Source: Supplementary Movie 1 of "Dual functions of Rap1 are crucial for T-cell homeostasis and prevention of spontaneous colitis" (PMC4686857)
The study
The authors rebuild the lymphocyte adhesion cascade in a flow chamber, using the mouse pro-B cell line BAF expressing human L-selectin and LFA-1, and also use mouse T cells lacking Rap1a and Rap1b. They test what Rap1 does when cells meet a vessel-like surface under flow.

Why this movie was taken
It is the control of a pair; the partner movie shows Rap1 knockdown cells. Control BAF cells (scramble shRNA) are perfused over a monolayer of the human endothelial cell line LS12, pre-treated with TNFα. The text cites the pair for the condition without the chemokine CXCL12; the caption does not state this. Single-panel phase contrast, no fluorescent marker. Methods for this assay: 10x objective, shear stress 2 dyne per square cm, 37 °C, frames recorded every 3.3 ms; whether the movie keeps that interval is not stated. No clock or scale bar is visible in the frames supplied.

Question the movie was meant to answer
How do control cells behave when they pass over the endothelial layer under flow, how often do they interact with it, and how do they move?

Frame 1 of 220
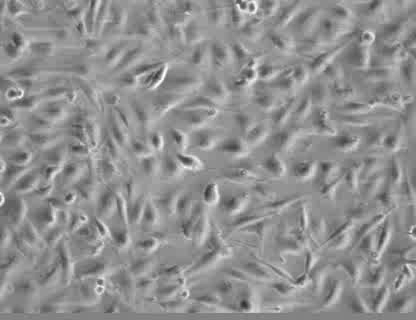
The endothelial monolayer here stands in for an inflamed vessel wall. LS12 cells form a nearly continuous sheet of spread, mostly elongated cells, whose thicker bodies and borders give the phase contrast. In other endothelia, TNFα raises adhesion molecules such as ICAM-1, the ligand for LFA-1, and can induce selectin ligands; the frame cannot show whether it has done so here.

Over this surface, flow carries BAF cells with normal Rap1 levels. L-selectin on microvilli typically makes bonds that form and break within fractions of a second, so a captured cell rolls as drag peels bonds at its rear and new ones form ahead. LFA-1 can add braking, and arrest if strongly activated, usually by chemokine. Rap1 is known to promote LFA-1 activation. Probably without CXCL12, this control asks how much tethering, rolling or stopping the cells manage with their basal Rap1, for comparison with the knockdown.

At this moment the wall is in place, but no interaction can be established. Small, round, bright-rimmed cells sit singly or in pairs on the sheet, and a few are cut by the upstream or downstream edge of the view. They may be BAF cells, or rounded or dying endothelial cells; only movement along the flow will separate them.

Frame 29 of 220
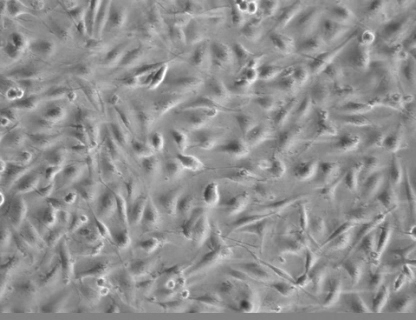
Two BAF cells have been caught by the endothelium in this interval, while faint streaks aligned with the flow mark unbound cells sweeping past. The first enters on the upstream side at about one diameter per frame, then creeps at about a third of a diameter per frame for some eight frames. Its braking begins about three diameters upstream of a stationary pair, on open endothelium, so contact with the pair did not start it. It then squeezes between the pair's two members and leaves at over one diameter per frame, slowing again as it nears another attached round cell.

The second, further across the stream, advances in uneven steps averaging 0.6 diameter over about eleven frames, almost stalls on open endothelium, then jumps to about two diameters per frame within a single frame. That sudden release is what breaking of the last tether should look like; in neutrophils, tether rupture makes the cell jump forward (PMC8230032). L-selectin is the likely bond, with any LFA-1 drag from basal Rap1 not separable here. Neither cell arrests.

Most round cells stay put, but the downstream-facing member of the pair creeps about 0.4 diameter along the flow, starting before the first cell reaches it, so it is only loosely held.

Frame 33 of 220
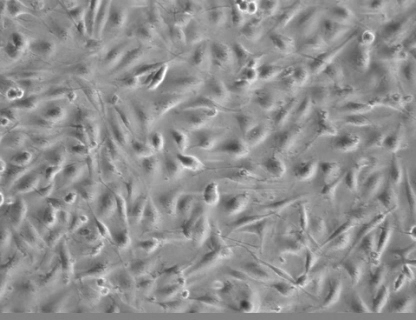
The two BAF cells now behave differently, which suggests different degrees of contact with the wall. The first passes beside another stationary round cell, covering less than its own diameter per frame, then moves on at roughly a diameter or more per frame. This is its second slow-then-fast episode, consistent with brief L-selectin tethers that hold and then give way. This second slowdown happens next to an attached cell, so touching that cell or entering its disturbed flow remains an alternative here, though the first slowdown began well upstream of the pair.

The second cell keeps going downstream at nearly two and a half diameters per frame, with no visible pause. Having crept earlier, it has probably lost its bonds and is now carried close to the wall. A further cell has just come in beside the attached round cell at the upstream edge, covering only about half a diameter in its first step. Faster streaks show that many other cells pass without being captured.

Neither followed cell arrests. If LFA-1 is adding drag through basal Rap1, it is not enough to stop them here.

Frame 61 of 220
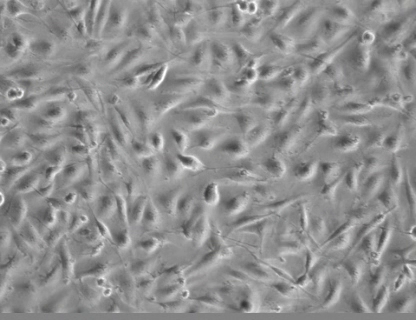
Without a lasting hold, BAF cells keep passing over the endothelium. Both cells that had been slow are soon carried out of reach, and the cell that hesitated at the upstream edge crosses the whole field at about three diameters per frame, a pace that fits an unbound cell skimming the wall. No new sharp, slow roller follows. Unbound cells continue to cross as faint streaks along the flow, so the supply has not run out; contacts are simply not becoming sustained bonds. Tethers lasting only a frame or two could still be missed.

This fits control cells whose L-selectin bonds are sparse and short-lived, leaving LFA-1, probably without chemokine, little chance to engage. A patch poor in ligand is a weak explanation, because this same endothelial field holds many slow Rap1-knockdown cells in the partner movie.

The loose member of the attached pair on the upstream half creeps a further fifth of a diameter along the flow. The other round cells and the monolayer hold their places against the shear.

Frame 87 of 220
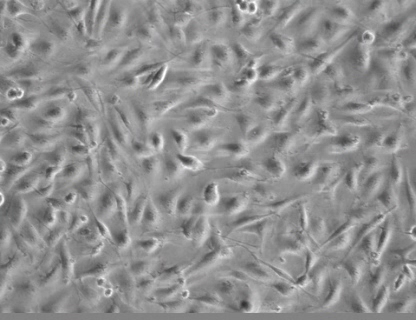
The endothelium captures no new BAF cell that moves slowly over this interval. Cells keep arriving, but they cross as streaks several cell diameters long, at different places from one moment to the next. Their supply therefore continues, and capture is the limiting step. L-selectin bonds probably either fail to form during the brief pass or break before a second bond can share the load. LFA-1 has little chance to bind unless a tether first slows the cell. Cells travelling too high to touch the wall would give the same result, and tethers of a frame or two could be missed.

Some cells make shorter, better-defined streaks and can be followed at roughly four diameters per frame, perhaps because they are nearer the wall, where flow is slower; they show no braking.

The attached round cells and endothelial sheet hold their places. At most, the loose upstream pair shifts by a small fraction of a diameter, too little to call rolling.

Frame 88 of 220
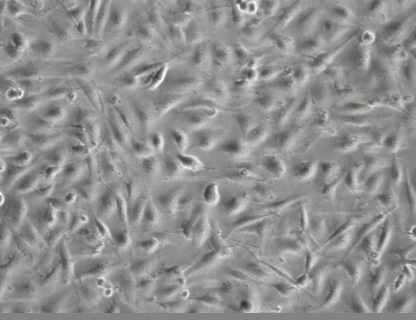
No BAF cell is held by the endothelium across this single frame step, and none appears as a sharp, round newcomer. Unbound cells are still passing: the faint streaks along the flow over the middle and downstream endothelium have gone from their earlier positions, and others lie along different paths. Any contact those cells made with the wall was therefore too brief to keep them in place until the next frame, as expected if L-selectin bonds fail to form or break before more can join, or if the cells pass above the surface without touching. The two frames cannot separate these, or show any contribution from LFA-1.

The endothelial cells in the centre have not changed shape; their altered shading is probably passing cells blurring the phase contrast. The attached round cells, including the loose upstream pair, stay where they were.

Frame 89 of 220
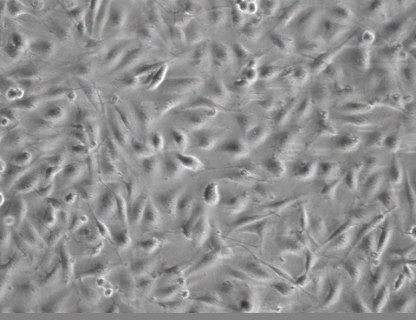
A BAF cell has now come close to the endothelium and is moving slowly enough to be seen as a round cell, the first such newcomer since the earlier slow movers left. It sits just inside what appears to be the upstream margin, where the previous frame shows only endothelium. The unbound cells crossing the downstream half still smear into streaks along the flow, so this one is moving much more slowly than they are.

It may be starting to tether, with L-selectin bonds slowing it and any LFA-1 made competent by basal Rap1 adding drag. Near-wall flow alone could also carry it slowly, and its paler rim than the attached cells' may mean it is slightly higher or still moving. A single position gives no speed; pauses or uneven steps next would favour adhesion.

The attached round cells and the monolayer hold, and shading changes downstream follow the passing streaks.

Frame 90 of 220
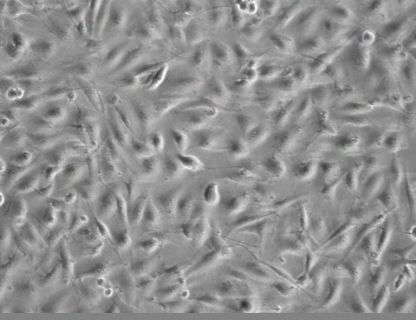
The newcomer BAF cell is not arrested: flow has carried it away from the place it occupied one frame earlier. A pale, rounded form about one cell diameter downstream, against the edge of an endothelial cell, is probably the same cell, though it is hard to separate from that cell's bright border. If so, the BAF cell is creeping along the wall while unbound cells are drawn into streaks several diameters long.

That slow travel fits L-selectin bonds that hold and release within a frame, perhaps with some LFA-1 drag from basal Rap1. A cell skimming the surface without bonds would also lag behind those higher in the stream, and with the frame interval uncertain, one step cannot be compared with the speed expected for an unbound near-wall cell. Uneven steps in the coming frames would favour tethering.

The streaks further downstream have changed paths again, so those cells remain uncaptured, while the attached round cells and endothelial sheet hold.

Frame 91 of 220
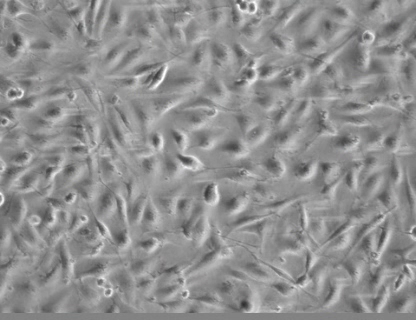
The BAF newcomer is still moving along the endothelium without arresting, and it is speeding up. It now stands clear as a pale-rimmed round cell, roughly one and a half diameters downstream of the rounded form seen against the endothelial border one frame ago. That bare position makes it likely that the form was indeed this cell. Its second step is about half as long again as its first, so whatever slowed it on entry is weakening, and no pause marks an individual tether.

Loss of a few brief L-selectin bonds, possibly with some LFA-1 made competent by basal Rap1, could produce this. A cell rising slightly from the wall into faster fluid would look much the same. At 3.3 ms per frame, this step would mean a few millimetres per second, probably too fast for a cell close to the wall at this shear; the movie may therefore use a longer interval, and the speed cannot yet decide between bonds and skimming.

The streaks follow new paths, so those cells were not captured, while the attached round cells and monolayer hold.

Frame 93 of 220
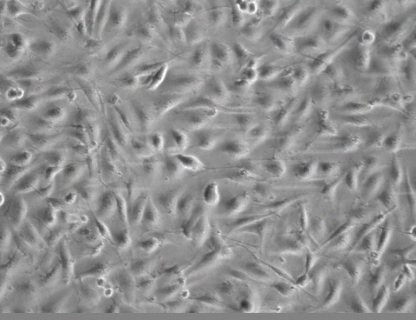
The BAF newcomer keeps travelling along the endothelium without a visible pause, which weakens the case that it is being held. It covers somewhat under two diameters in each of the two frame steps, about twice its first step after entry, although its middle position is partly lost against an endothelial border. By the end, its outline is drawn out along the flow, more likely blur from motion during the exposure than deformation by a bond. L-selectin bonds that hold and release usually give jerky travel; a steady climb to an even pace looks more like a cell skimming close to the wall, though bonds shorter than a frame could escape notice. Any LFA-1 drag permitted by basal Rap1 is not stopping it.

The cell now lies just upstream of a stationary round cell, touching or nearly so, where collision or altered flow could slow it without endothelial adhesion. Elsewhere, unbound cells still cross as long streaks, and the attached cells and monolayer hold.

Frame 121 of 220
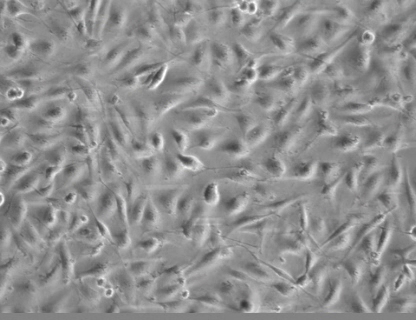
The BAF newcomer was not captured. It brushes past the stationary round cell without slowing, and that cell stays put. Over the next few frames it speeds up from under two to about three diameters per frame and keeps that pace along the same path until it leaves at the downstream edge. Contact with the attached cell therefore did not hold it, and there was no pause anywhere on the way. Its rise from about one to three diameters per frame was gradual. A few L-selectin bonds, perhaps with weak LFA-1 drag from basal Rap1, may have slowed it at first and been lost; gradual lift into faster fluid would look the same and fits the smooth acceleration at least as well.

After it has gone, no slow, sharply outlined cell follows. Unbound cells still cross as streaks, including a shorter one over the central endothelium that may be nearer the wall. Capture therefore still limits adhesion, although ties lasting a frame or two could be missed. The endothelial sheet and attached cells hold.

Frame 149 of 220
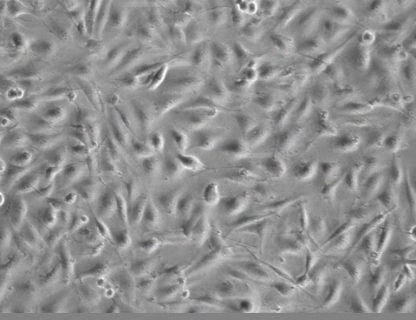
The endothelium again fails to hold any BAF cell long enough to slow it. Unbound cells keep arriving and cross as long streaks, their paths changing each time, over both the upstream endothelium and the central and downstream cells. A BAF cell travelling at the last newcomer's early pace, under two diameters per frame, would need roughly twenty frames to cross this field, so sustained rolling across it should have been noticed. Tethers lasting only a frame or two could still have been missed.

So far only three cells have stayed slow for several frames and none has arrested, so lasting interactions look infrequent with normal Rap1. Sparse, short-lived L-selectin bonds probably leave LFA-1 little time to engage, and without chemokine much of it may stay in a low-affinity state. Cells passing too high would look alike.

The attached round cells and endothelial sheet stay in place.

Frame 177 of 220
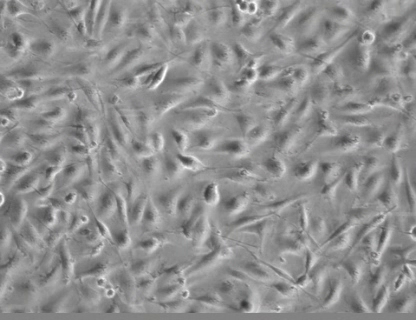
A BAF cell has just been slowed at the upstream margin, after a long stretch in which others only streamed past. It appears as a small, sharply outlined round cell beside the attached round cell cut by that edge, moves about one diameter in the next frame and about two in the one after, blurring as it goes. A brief L-selectin tether that held and then gave way would explain this, with LFA-1 drag at basal Rap1 possible; contact with the attached cell, or its disturbed flow, would explain it equally well. Before this, streaks lay on new paths each time and none resolved into a slow cell, so delivery continued while capture stayed rare.

At the attached pair near the upstream margin, one of the two sharp outlines turns pale and indistinct in the final frame only. A BAF cell is probably passing over the pair, since a nearby endothelial cell also loses contrast as streaks cross; displacement or detachment of a member is less likely but cannot be excluded from one frame.

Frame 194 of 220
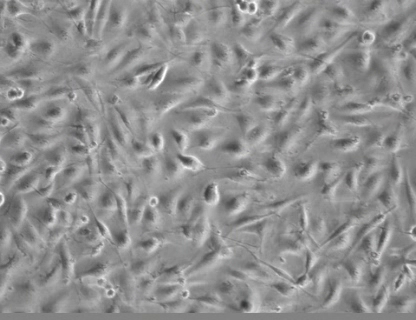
The BAF cell that entered at the upstream margin is now travelling along the endothelium in uneven steps, the clearest tethering so far together with the early cell that crept and then suddenly let go. It slows against an attached round cell, passes it at about half a diameter per frame, drops to about a fifth for four frames, then speeds up to nearly one. Its slowest stretch lies on open endothelium, about two or more diameters from the nearest attached round cells, so collision or shelter explains it poorly. Brief L-selectin bonds probably held it and then gave way under drag. LFA-1 made competent by basal Rap1 may have helped, but the cell never arrests. Local relief in the endothelial surface could also change its speed.

Others still streak past, so this fourth cell to stay slow for several frames remains a rare capture. The upstream pair is again two sharp outlines, favouring a passing BAF cell over detachment; the endothelial sheet holds.

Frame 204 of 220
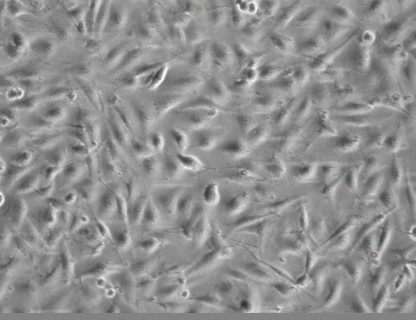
The BAF cell that had been tethering has now let go, and flow is carrying it away. It makes one last half-diameter step, moves at slightly over one diameter per frame for two frames, then at about two and rises to two and a half, blurring as it speeds up, with no sustained pause before it nears the downstream edge. Its last L-selectin bonds probably broke and were not replaced, and any LFA-1 drag from basal Rap1 could not hold it.

The previous newcomer reached a similar final pace, and the slowest of the cells that cross without ever braking move at about two and a half to three diameters per frame, so this is probably the speed of an unbound cell close to the wall. Against that, this cell's earlier steps of about a fifth of a diameter look strongly braked, which supports brief tethering. Lift into faster fluid could also explain some of the acceleration.

The endothelium holds no replacement; other cells pass as streaks, while the attached round cells and monolayer stay put.

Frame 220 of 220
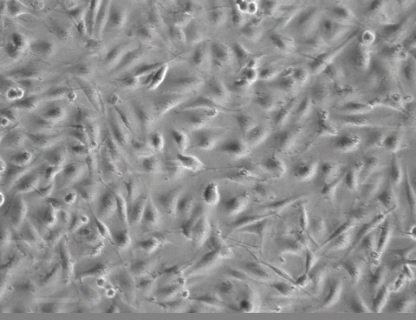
The movie ends with BAF cells still being delivered but none visibly held by the endothelium. The cell that let go slips out at the downstream edge at the start of this interval, and no sharp, slow cell replaces it. Unbound cells cross as streaks along changing paths; a few shorter ones over the downstream endothelium may be cells nearer the wall. The attached round cells, including the upstream pair, and the endothelial sheet keep their places, so no newly arrested cell has joined them.

Overall, normal Rap1 levels allow only occasional slow, sometimes uneven travel: four cells stayed slow for several frames and none arrested, against some seventy-five followed as they passed without braking. Brief tethers could be missed. Probably L-selectin bonds form sparsely and break before LFA-1, perhaps without chemokine, can stabilise the cell. Lack of ligand is unlikely, because in the partner movie this same endothelial field holds many slow Rap1-knockdown cells. Normal Rap1 therefore seems to limit these slow interactions rather than support them, though one movie of each kind is a thin basis.

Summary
BAF cells with normal Rap1 are carried over an endothelial sheet. To slow down, a cell must form bonds, typically L-selectin bonds that form and break quickly. LFA-1, which Rap1 helps activate, can then add braking. Delivery continued throughout, with unbound cells crossing at about three to five diameters per frame, but lasting capture was rare. The first slow cell (frames 6–36) crept at a third of a diameter per frame, squeezed between two attached cells and sped off. The second (frames 10–35) advanced about 0.6 diameter per frame on open endothelium, nearly stalled, then jumped to two diameters per frame. The third entered slowly at frame 89, accelerated smoothly and had left by frame 105. The fourth entered at frame 175, slowed to about a fifth of a diameter per frame on open endothelium (frames 184–188), let go and left at frame 206. No passing cell was seen to arrest, and the endothelium held its shape. Probably the bonds were too few or brief for LFA-1 to stabilise a cell. Receptors and Rap1 activity were not visible.

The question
Most control cells pass without detectable capture. Four stayed slow for several frames and none stopped, while about seventy-five others could be followed without braking; many faster cells were not counted, so four is a minimum number of events and not a true frequency. The second and fourth cells give the best evidence of tethering: slow, uneven steps away from attached cells, then sudden or progressive release. The first began to slow about three diameters upstream of the attached pair, so contact does not explain all of its braking. The third may only have skimmed.

The partner knockdown movie shows the same endothelial field, yet slow, sharp-edged cells are detected there more than ten times as often, although fewer fast cells could be followed. Scarce ligand on this patch is therefore not why control cells fail to hold. In these two movies, normal Rap1 goes with less rolling, the reverse of what a simple loss of LFA-1 activation would predict. The order of the two recordings, receptor levels and cell input are not known, and each condition is one movie.

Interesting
First, Rap1 seems to restrain rolling here. Rap1-GDP is reported to keep lymphocytes rigid through the kinase LOK and phosphorylation of ezrin-radixin-moesin proteins (PMC7325102), and membrane tethers lower the force on adhesive bonds in neutrophils (PMC8230032). A stiff control cell may therefore extend few tethers and lose its bonds sooner. The link to these cells is a guess; measuring tether length and bond lifetime in both cell types would test it.

Second, the loose member of the attached pair crept about 0.8 diameter downstream between frames 1 and 87, then about a quarter more by frame 220, ever more slowly. It is absent from the knockdown movie, whereas the other attached round cells examined are present in both and so belong to the patch. It may be a BAF cell hanging from its partner or the wall by a stretching membrane tether. The movement is clear, but the cause is a guess. A membrane dye and stopping the flow would show a tether and any recoil.

Third, released cells reached about two and a half to three diameters per frame, matching the slowest cells that never braked. If that is near-wall free speed, frames are probably tens of milliseconds apart rather than 3.3, and steps of a fifth of a diameter reflect strong braking. Confidence is moderate. Original timestamps, and L-selectin or LFA-1 blockade separately, would test the interval and the brake.

